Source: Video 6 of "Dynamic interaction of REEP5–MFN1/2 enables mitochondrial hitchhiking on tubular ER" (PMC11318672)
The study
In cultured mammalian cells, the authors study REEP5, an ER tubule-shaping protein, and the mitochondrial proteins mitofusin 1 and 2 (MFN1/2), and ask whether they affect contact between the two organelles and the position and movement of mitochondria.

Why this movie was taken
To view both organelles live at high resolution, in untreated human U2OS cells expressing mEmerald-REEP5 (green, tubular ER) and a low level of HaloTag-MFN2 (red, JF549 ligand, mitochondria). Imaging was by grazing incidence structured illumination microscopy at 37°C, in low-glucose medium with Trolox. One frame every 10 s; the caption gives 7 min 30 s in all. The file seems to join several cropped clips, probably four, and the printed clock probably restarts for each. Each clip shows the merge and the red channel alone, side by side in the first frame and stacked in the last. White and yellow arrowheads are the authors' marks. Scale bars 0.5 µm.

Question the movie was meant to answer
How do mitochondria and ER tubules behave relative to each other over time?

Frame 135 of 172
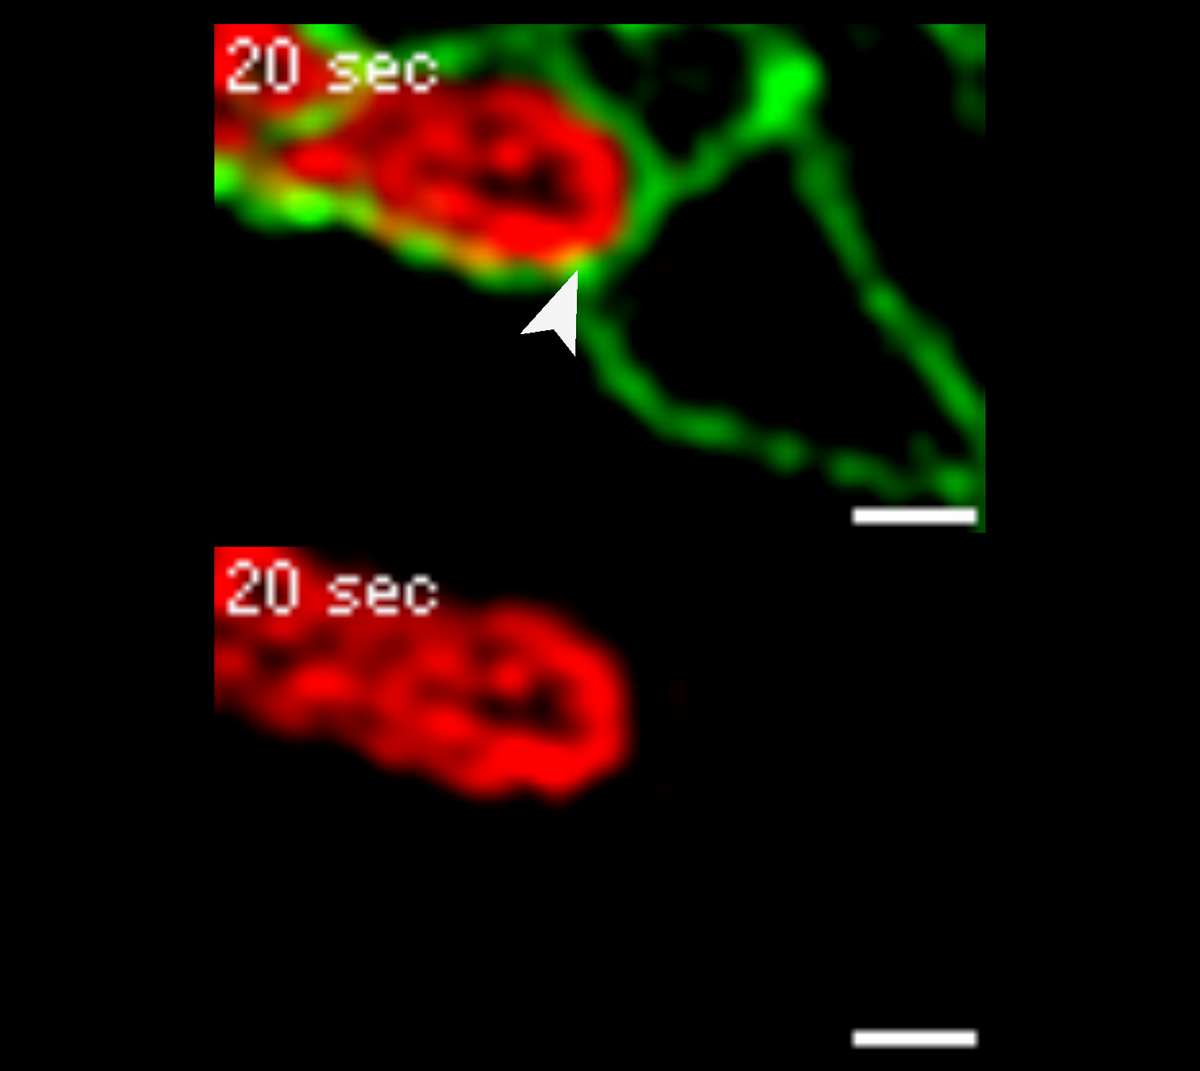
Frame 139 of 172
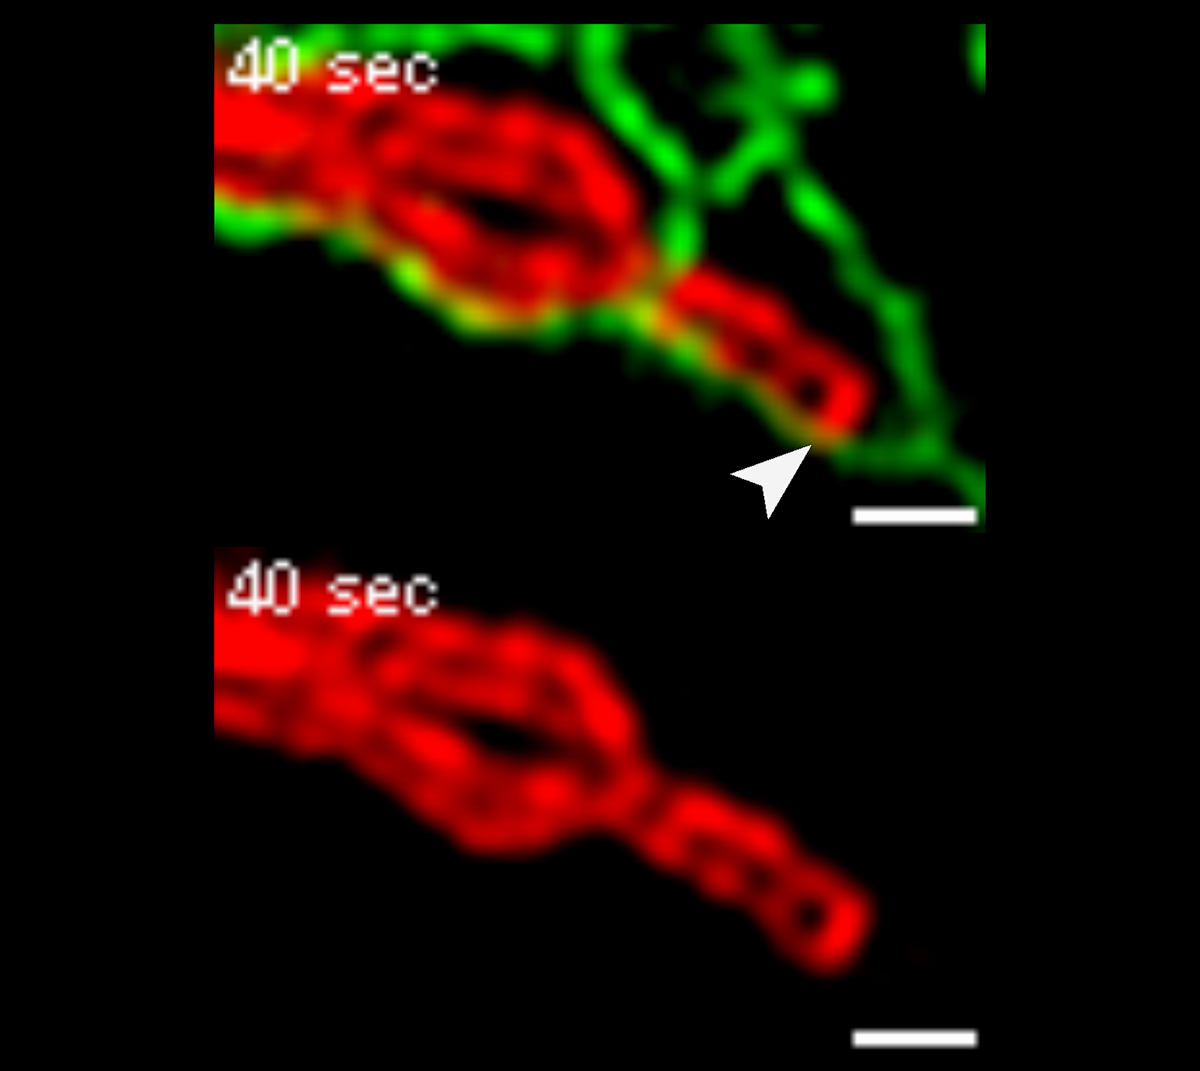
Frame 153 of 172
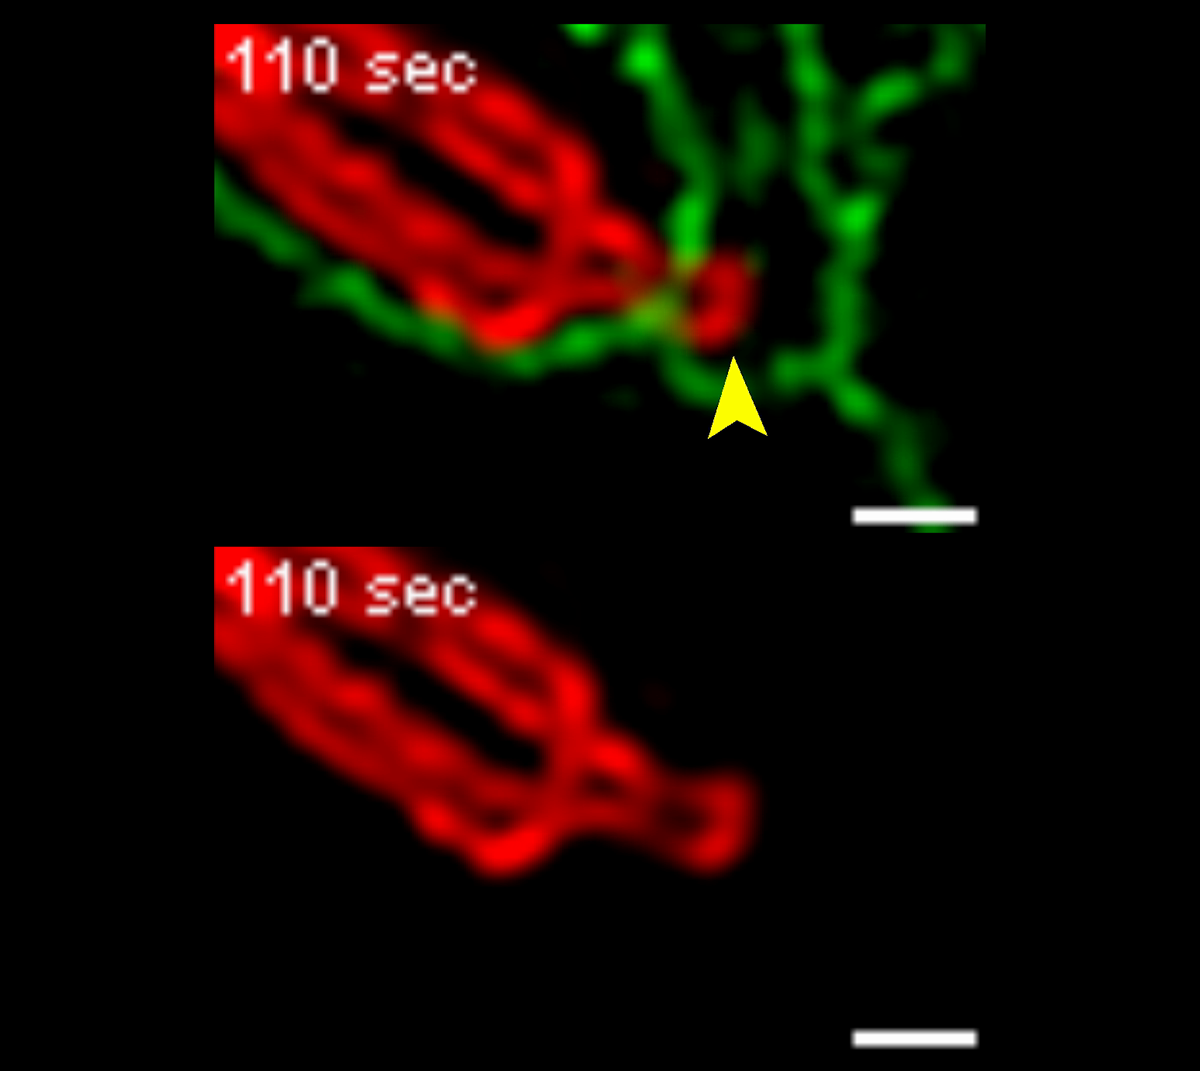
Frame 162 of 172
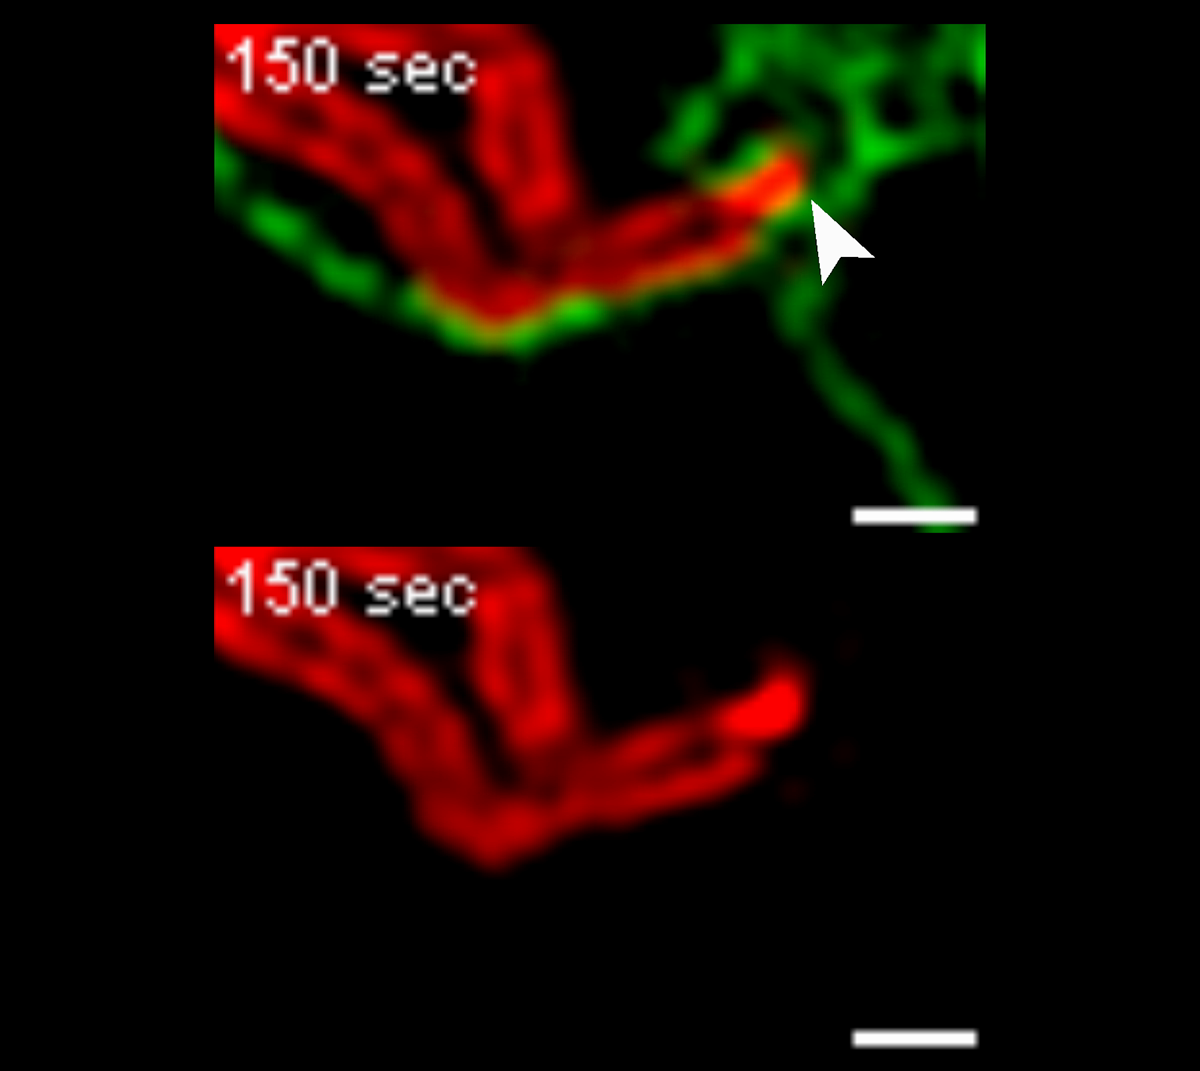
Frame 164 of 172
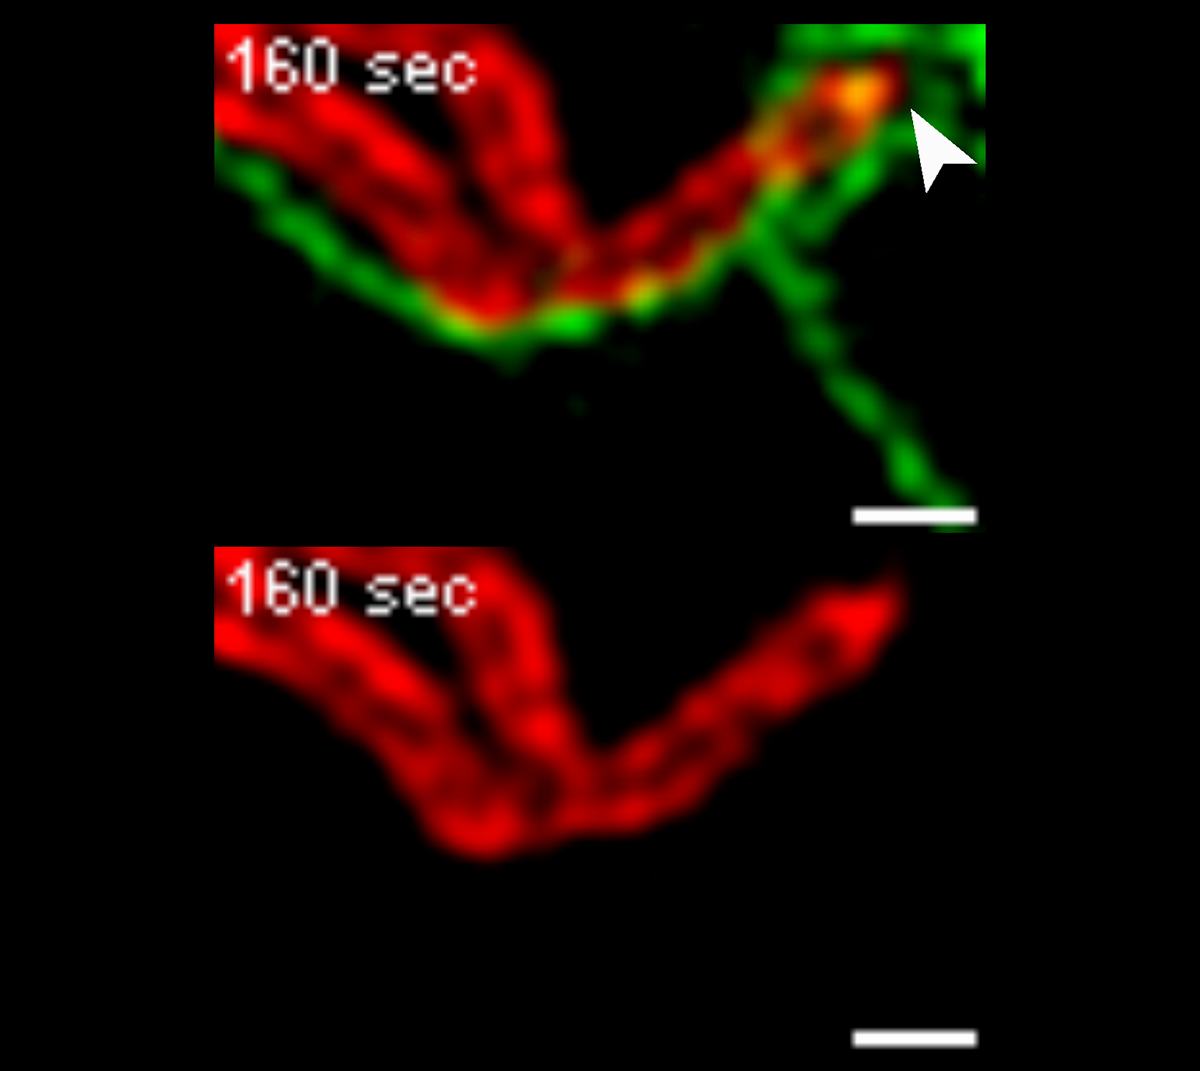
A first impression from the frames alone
A thin MFN2-outlined extension is drawn out, withdrawn to a stub, then regrown in a new direction toward different ER, leaving what looks like a branch. Seen: between 20 and 30 s a tube about 0.3 µm wide shoots from the front corner where ER was attached. It shortens to a stub by 50-110 s. After ER caps it at 120 s, it regrows at a clearly different angle into another ER region by 160 s, and two body limbs now meet at its base. Established: motors can pull thin mitochondrial tubules, often from ER contact sites. Inference: the stub may persist as a primed protrusion that the next ER contact redirects, so that one failed extension becomes a lasting branch. The notes treat the extension and regrowth mainly as episodes; the reuse and change of direction are the unexplained part.

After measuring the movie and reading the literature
A mitochondrial sprout retracts, then regrows another way
In one filmed case, a looped mitochondrion pushes out a thin tube, pulls it back to a stub lying just beyond a crossing strand of endoplasmic reticulum, and then grows out again about 60 degrees away with endoplasmic reticulum, probably that same strand, at its tip.

What cannot be tested comes first. The clip has no microtubule, matrix or depth information and one frame per 10 s, so the pulling force, the steering, a shared lumen and the identity of ER strands between frames are all inference. It is also one event in one cell.

The event itself is real. A looped mitochondrion arrives with ER round its front (10-20 s). By 30 s a tube about 0.3 um wide has shot out at least to the crop edge; it halves by 40 s, is a stub from 50 to 110 s, and regrows until 160 s about 63 degrees from its first axis. There are no splices within the clip, and the panels are registered.

The reader's 'different ER' is doubtful. An ER strand crosses the tube in 9 of 9 time points from 30 to 110 s, its distance behind the tip falling from 1.63 to 0.36 um; at 120 s ER is 0.06 um behind the tip's edge. These distances survive random displacement of the hand-drawn axes, except in some trials at 30 s. Because the neighbouring strands keep their arrangement, I think the stub slipped back behind the same strand and advanced with it. Against this, the gap was steady from 70 to 110 s and closed in one step as the loop opened, so new contact is possible. From 70 to 110 s (5 of 9 points) the strand sits at the narrowest, dimmest part of the tube; at 30-40 s it does not. A hold or constriction is therefore unproven. The axis seems to begin turning before the tip is capped, but by little more than the placement error. The 'primed stub' remains a possibility only.

In V7, an ER-linked bend sprouts a side branch that withdraws to a stub. That stub is absorbed without regrowth and shows no clear ER-crossed neck. So sprouting and withdrawal repeat; the rest does not.

The source paper prints this clip as Fig. 3 A'''', its catch-release-recatch cycle, with attachment to another ER tubule. Fig. 4 does not show the event. The ER left across the neck, which qualifies the word 'release', is not mentioned in the passages read. Extending and retracting tubules at ER contacts are known, as are thin tails that either retract or are cut where ER crosses them.

I conclude that this is a known behaviour shown unusually clearly, with one small new lead: an uncut, ER-crossed stub that regrew in another direction. Faster 3D imaging with microtubules would settle it.

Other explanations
1. Authors' catch-release-recatch, with attachment to another ER tubule. For: the tip itself is off ER at 50-110 s and on ER from 120 s; the gap closes in one step. Against: ER still overlies the neck in every 'release' frame, so only the tip is visibly free. Genuinely different ER at 120 s: 0.35.
2. Reader's primed stub redirected by the next ER contact. For: regrowth follows capping and runs along ER; most of the turn (-5 to +30 deg) comes at and after capping. Against: a turn of about 13 deg precedes it, though near the placement error; the ER moves with the tip, so which leads is unknown; the V7 stub was absorbed. 0.2.
3. Steering by a microtubule or crossover shared by ER and mitochondrion. Fits the co-movement and nocodazole sensitivity; untestable here. 0.5, compatible with the best explanation.
4. Fold, rotation or second mitochondrion mimicking a branch. Against: the outline is traceable at each step. For: the loop opens abruptly at 110-120 s and there is one plane. 0.15.
5. Splice, registration or display artefact. Against: checks. SIM reconstruction may exaggerate the neck dip. 0.03 for the whole event.

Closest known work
Nearest: PMC10998583 (opened, passages read): a thin tubule drawn from a mitochondrial body either detaches or retracts; ER crosses tubule or body-tubule junction where it divides. Same: body-tail shape, retrieval, ER across the neck. Differs: there ER crossing is tied to fission; here there is no visible separation and the tube regrows.
PMC11318672 (source, opened): same clip, named catch-release-recatch; differs in stating release and attachment to another ER tubule.
PMC7478960 (opened, passages read): tubules rapidly extended and retracted by KIF5B along microtubules, mostly at ER contacts. Same: extension and retraction. Differs: no regrowth of one stub in a new direction in the passages read.
PMC10215794 (review, passages read): organelle extensions extend and retract; long peroxisomal ones bend onto another microtubule and branch (unpublished observations). Different organelle.
PMC11245118 (not opened; search abstract only): ER-anchored INF2 actin in organelle fission and movement.
Left as new: one example of an uncut, ER-crossed stub that regrows in another direction.

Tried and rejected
Spliced or repeated frames as the cause: repeats are for playback only. Panel misregistration: r 0.997. Hand placement as the cause of the ER distances: survives jitter at 40-140 s (a first attempt, a check, returned nothing). ER-marked narrowing throughout: rejected, it is absent at 30-40 s and clear only at 70-110 s. Turn before capture as firm evidence: downgraded, near the placement error. ER-crossed neck in V7: not clearly present. Full regrowth in V7: not found. V8: too coarse. Automatic V7 scale-bar detection failed, so no V7 lengths are given.

